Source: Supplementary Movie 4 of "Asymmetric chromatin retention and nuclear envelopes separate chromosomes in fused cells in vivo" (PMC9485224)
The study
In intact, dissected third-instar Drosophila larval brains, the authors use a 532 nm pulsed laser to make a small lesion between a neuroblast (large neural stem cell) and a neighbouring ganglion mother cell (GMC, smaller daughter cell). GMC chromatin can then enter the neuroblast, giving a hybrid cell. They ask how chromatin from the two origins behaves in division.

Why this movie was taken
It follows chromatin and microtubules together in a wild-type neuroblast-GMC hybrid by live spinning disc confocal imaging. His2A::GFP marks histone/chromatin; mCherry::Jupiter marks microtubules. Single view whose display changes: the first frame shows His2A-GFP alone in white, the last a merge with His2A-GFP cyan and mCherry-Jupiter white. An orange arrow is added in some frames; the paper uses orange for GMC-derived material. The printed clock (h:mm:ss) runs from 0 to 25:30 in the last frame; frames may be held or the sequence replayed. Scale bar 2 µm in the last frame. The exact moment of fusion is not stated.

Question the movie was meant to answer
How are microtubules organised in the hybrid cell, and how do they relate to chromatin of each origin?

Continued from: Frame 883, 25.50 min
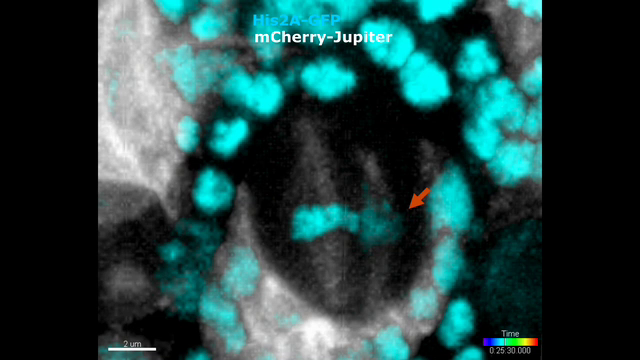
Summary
The hybrid cell forms the neuroblast's spindle first, then gathers the GMC chromatin on a second microtubule array beside it. Times follow the printed clock. At 8:30 the neuroblast is in interphase or earliest prophase, its Jupiter signal concentrated in a presumed apical crescent plus a small opposite focus. Both become compact asters while chromosomes condense, from about 12:30 to 16:00, with microtubules still excluded from the nucleus. The envelope opens at about 16:30-17:30: the nuclear histone haze drops away and diffuse Jupiter evens out between nucleus and cytoplasm. Spindle fibres reach the chromosomes by 18:30-19:00, and capture then probably drives them into a metaphase-like plate by 22:00.

The GMC chromatin remains diffuse near the cell edge until about 21:00, then moves inward. A faint Jupiter patch appears against it at 22:00, becomes a streak by 23:00-23:30 and extends into a narrow half-spindle. By 25:30 the two chromatin masses lie end to end, still distinguishable. The laser lesion, the moment of fusion and anaphase are not shown, so how the genomes segregate remains unknown.

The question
The movie answers partly. At 25:30 (merged view, 25.50 min), the neuroblast plate sits within a bipolar spindle, while a thinner, roughly parallel array ends at the dimmer GMC chromatin. The apical ends lie about 2.5 µm apart with no visible link, favouring separate arrays for the two genomes over one shared spindle. The merged replay from 22:00 shows the second array forming; the frame at 13.04 min shows the two chromatin masses side by side. The GMC array's basal half and poles are poorly resolved, so its bipolarity is probable, not shown. Origin rests on the opening card's arrow key and continuous tracking, because His2A labels both genomes. What nucleates the second array is unresolved here; in another hybrid of the same study (Supplementary Movie 5) a second, smaller pair of asters enters from the GMC side, which favours GMC centrosomes. Distances use the labelled bar; the two views' bars disagree by about 1.4-fold.

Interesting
1. The GMC chromatin stays dim and loose beside a condensed plate, and a dim GMC mass also lies beside the plate in the hybrid of Supplementary Movie 3. Its envelope may have opened late, or its cell-cycle state may resist the neuroblast's mitotic kinases. The difference is clear in this plane, but focal depth could contribute and the cause is a guess. Imaging lamin, phospho-histone H3 and full z-stacks would test it.

2. The second array becomes visible about four minutes after the neuroblast's spindle begins to form, yet soon runs nearly parallel at the same level. Shared cortical cues or unseen linking fibres could align them. In Supplementary Movie 5 two such arrays come together into one spindle before anaphase, and bovine zygotes also build two spindles that align (PMC8563290), so the separation seen here may be temporary. I am moderately sure of the alignment, but it is one cell. Labelling centrosomes and Pins or Mud, then cutting one array by laser or depleting Mud, would separate these explanations.

3. The masses touch through a short link without visibly mixing. The link traces back to the end piece of the neuroblast's own plate, so it is probably neuroblast chromatin touching or overlapping the GMC mass, but I am unsure. Photoconvertible histone in the GMC before fusion, followed through anaphase with kinetochores labelled, would show whether they are joined and where each genome goes. It would also show whether late GMC attachment delays anaphase, which has not begun eight to nine minutes after envelope opening, against about seven in the unfused neuroblast of Supplementary Movie 2.

